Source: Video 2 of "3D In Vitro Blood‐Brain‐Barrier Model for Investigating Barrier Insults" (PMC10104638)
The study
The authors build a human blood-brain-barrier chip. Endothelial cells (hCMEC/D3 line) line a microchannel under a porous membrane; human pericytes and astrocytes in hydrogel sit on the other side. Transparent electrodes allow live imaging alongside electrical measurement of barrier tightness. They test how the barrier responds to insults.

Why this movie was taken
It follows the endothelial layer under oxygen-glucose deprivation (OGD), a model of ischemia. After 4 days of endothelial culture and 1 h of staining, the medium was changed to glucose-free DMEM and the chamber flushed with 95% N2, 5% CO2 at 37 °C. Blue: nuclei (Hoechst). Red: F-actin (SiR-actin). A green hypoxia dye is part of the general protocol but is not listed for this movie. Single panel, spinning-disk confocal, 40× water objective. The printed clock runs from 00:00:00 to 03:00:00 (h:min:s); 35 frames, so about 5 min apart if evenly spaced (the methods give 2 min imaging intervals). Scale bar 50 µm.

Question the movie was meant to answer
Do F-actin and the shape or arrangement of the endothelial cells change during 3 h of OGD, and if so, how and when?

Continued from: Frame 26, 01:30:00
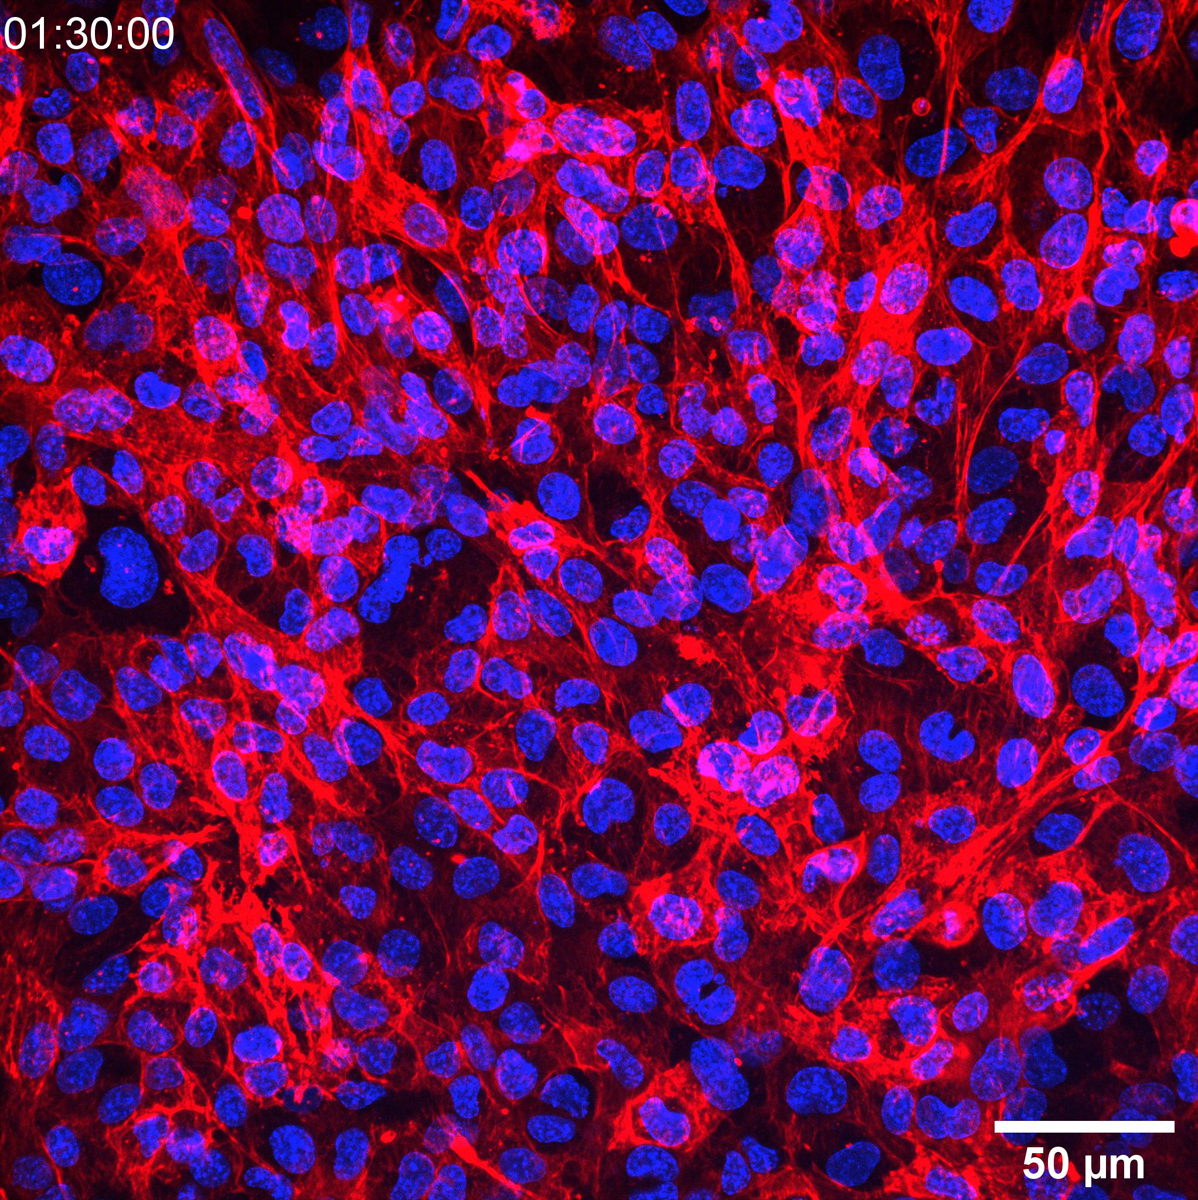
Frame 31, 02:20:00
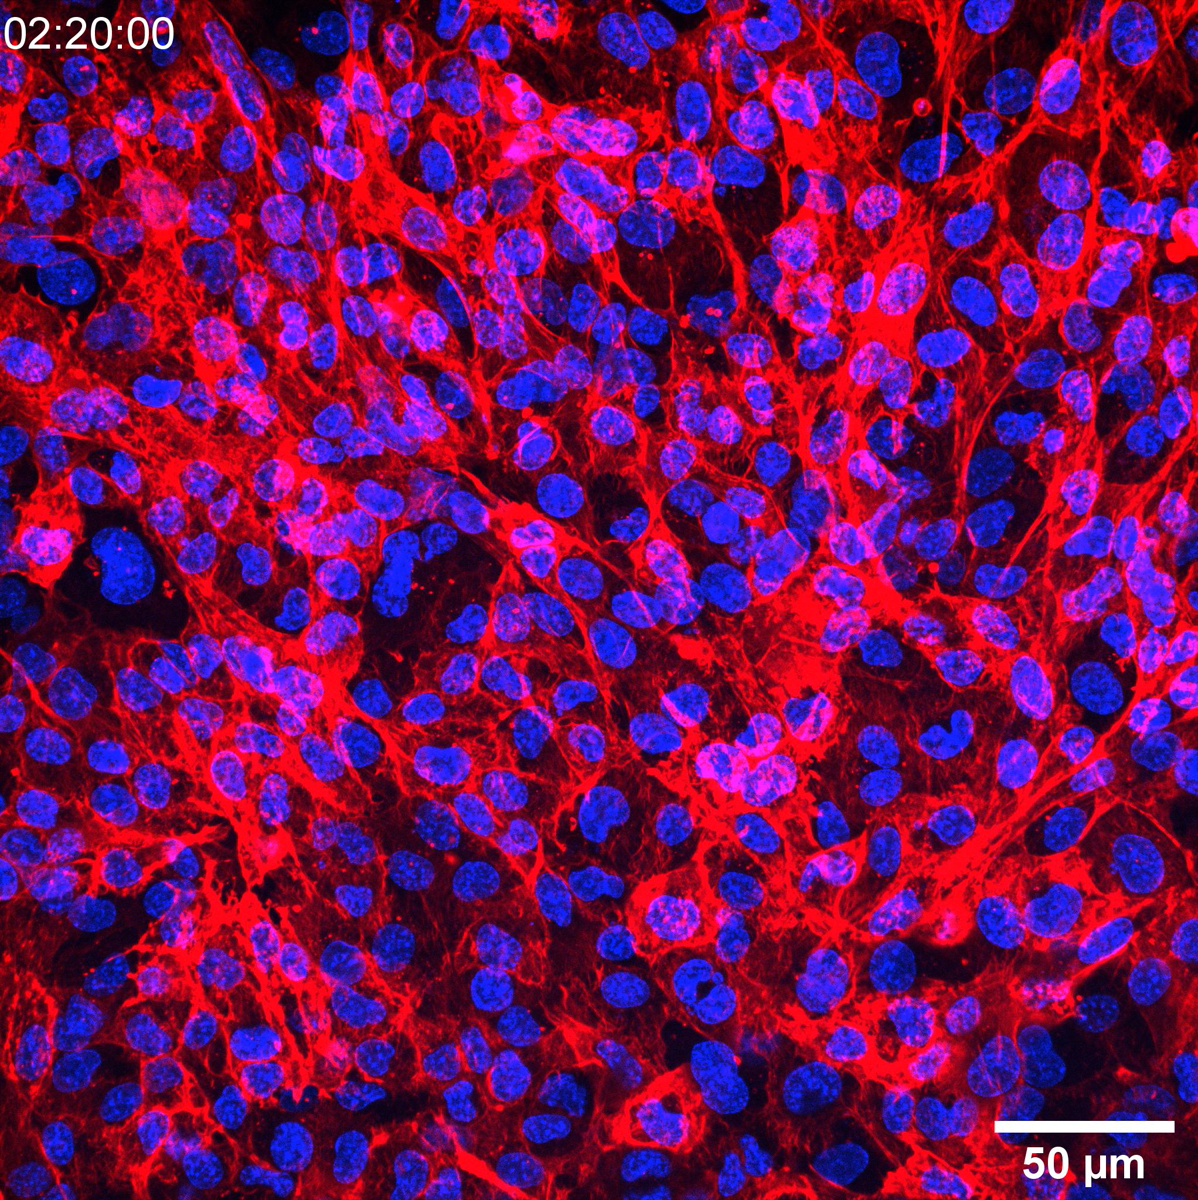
The endothelial layer still keeps its cohesion at 140 minutes, with denser F-actin labelling but no collective retraction. Stress fibres and perinuclear meshes gain most between about 110 and 120 min, then change little. The lower cells had just blurred out of focus and returned, so recovery explains part of that step; yet actin exceeds its 90 min level by about 8% while nuclei look similar. Filament bundling under Rho-kinase-driven tension would fit, but so would further SiR-actin retention.

The mitotic cell at lower right blurs, then at 130 min shows the same single chromosome plate inside its actin-rich cortex. It has not entered anaphase, about two hours after the plate was first clear. A spindle checkpoint held on by low energy could do this: oxygen-deprived worm and fly embryo cells arrest in metaphase (PMC1343549). Dye or light damage could also delay it.

Actin cables now border several dark areas more sharply. Many of these areas still contain nuclei and none clearly expands, so most are probably poorly labelled cells. The tapered bundle near the lower edge persists without its neighbouring strip widening further, and the retracted cell does not respread. Most nuclei stay speckled and keep their neighbours: the cells probably still have enough energy to maintain adhesion, though subtler junctional leakage remains possible.

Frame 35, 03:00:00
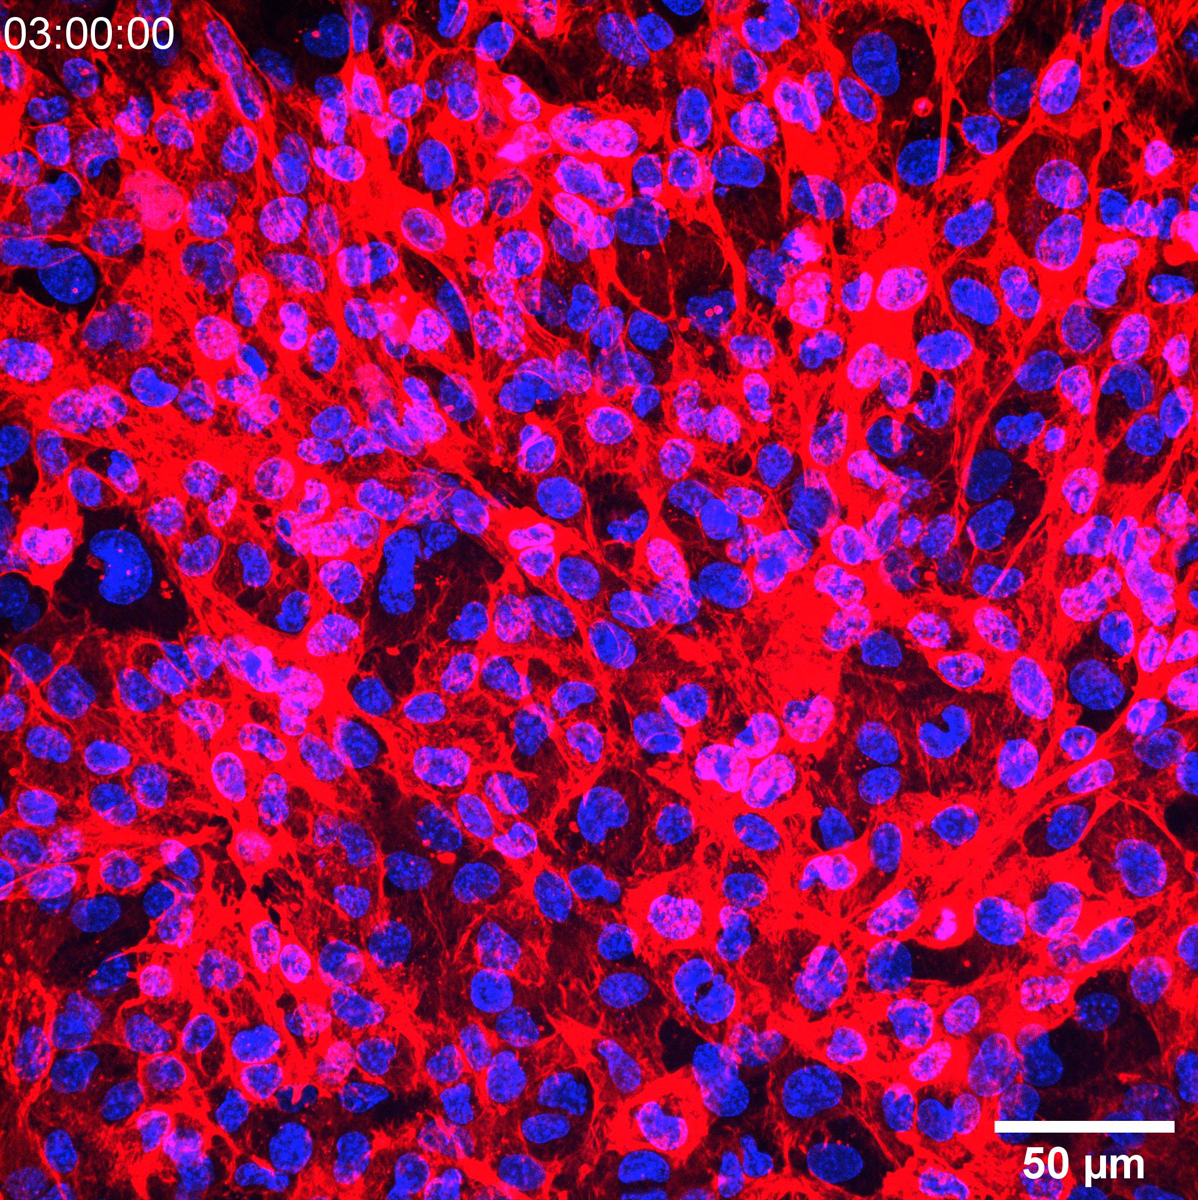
The endothelial layer ends three hours of OGD cohesive but with much stronger F-actin labelling. The signal rises modestly to about 02:40, then jumps by 03:00, thickening cables, filling perinuclear meshes and spreading over many nuclei. The jump is broad and reaches even dim areas, and Hoechst rises too, slightly where focus held and more where upper cells came back into focus, so part of it probably comes from imaging. Rho-kinase-driven bundling or SiR-actin retention, perhaps as falling ATP slows efflux, could add the rest. Saturated areas can make separate fibres look fused, so neither the timing nor the size of the rise measures actin assembly.

One cell upper right of centre does change. Actin gathers over its nucleus at 02:40, and by 02:50 the nucleus has shrunk by about a third into a compact, irregular, bright body that persists at 03:00. This probably marks a strongly contracting or dying cell.

The mitotic cell at lower right is in focus again and still has a single condensed chromosome mass, with no anaphase after nearly three hours.

Most other nuclei remain speckled beside their neighbours, and the dark patch near the lower-right edge keeps its size. This supports remodelling before gross collapse, without showing that the barrier is still tight or that OGD caused the change.

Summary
Brain endothelial cells form a barrier by sealing their borders, and actin both anchors those junctions and generates tension on them. OGD restricts the ATP supply needed for actin turnover, ion pumping and drug efflux. In this crowded, partly overlapping layer, F-actin began patchy, with stress fibres in some cells and little labelling in others. In the first 20 min, two upper cells contracted, one with blebs, and a lower-left cell withdrew an actin sheet, leaving a small actin-poor opening. Between 64 and 72 min a cell near the lower edge collapsed its spread margin into a dense bundle and left a dark strip that persisted. Late on, one nucleus upper right of centre shrank by about a third. One mitotic cell kept its chromosomes in a single plate for nearly three hours. Overall F-actin labelling rose about fourfold to fivefold in displayed brightness, but the step at 18 min was uniform and looks like an imaging change, and the jump at 03:00 is partly so. The slower rise from 28 to 60 min, with little nuclear change, could be filament bundling or SiR-actin uptake, which in HeLa cells has a half-time near 111 min (PMC12684325). Most nuclei stayed speckled beside the same neighbours, without collective retraction.

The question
This movie answers partly. F-actin labelling clearly increases, as 00:20, 01:00, 01:30 and 03:00 show, mainly by strengthening the existing pattern, but its size and timing do not measure actin assembly. Real shape change is best supported in single cells: contraction of two upper cells and retraction at lower left by about 00:12, relaxation of the upper cells by 00:40–01:00, margin collapse near the lower edge at 01:08–01:12, and nuclear shrinkage at 02:50. The layer's arrangement is otherwise kept through 03:00. Cell outlines are too incompletely labelled to measure shape across the layer. Without normoxic controls, junction markers or tightness measurements, the movie cannot show that OGD caused these changes or whether the barrier leaked.

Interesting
1. The mitotic cell at lower right has a plate by 00:08 and has not entered anaphase by 03:00. In the study's separate 1 h OGD recording, one cell with an aligned plate at 10 min separates its chromosomes at about 42 min. Oxygen-deprived worm and fly embryo cells arrest in metaphase (PMC1343549), so an energy-dependent checkpoint hold is possible; spindle damage, dye or light are others. Confidence: high for the delay, low for its cause. Test: tubulin and checkpoint labels with normoxic and reoxygenated controls.

2. The giant nucleus at left, in an actin-poor territory, is oval at 00:00, slightly notched by about 00:20 and kidney-shaped by 03:00, while its projected area falls by about a fifth. A lower-central nucleus, already two-lobed at 00:02, nearly closes its cleft around a hole by 01:30, beside a small DNA body. Across the layer, nuclear outlines do not become more indented on average. Local cytoskeletal pressure, weak lamina or earlier division errors are possible. Confidence: high for shape, low for mechanism or an OGD link. Test: z-stacks with lamin, centrosome and membrane labels, plus normoxic controls.

3. The contraction of two upper cells reverses during OGD, whereas the lower-edge cell does not respread. Some cells probably keep enough energy to relax. Confidence: moderate. Test: Rho-activity and ATP sensors with a membrane label, with and without Rho-kinase inhibition.

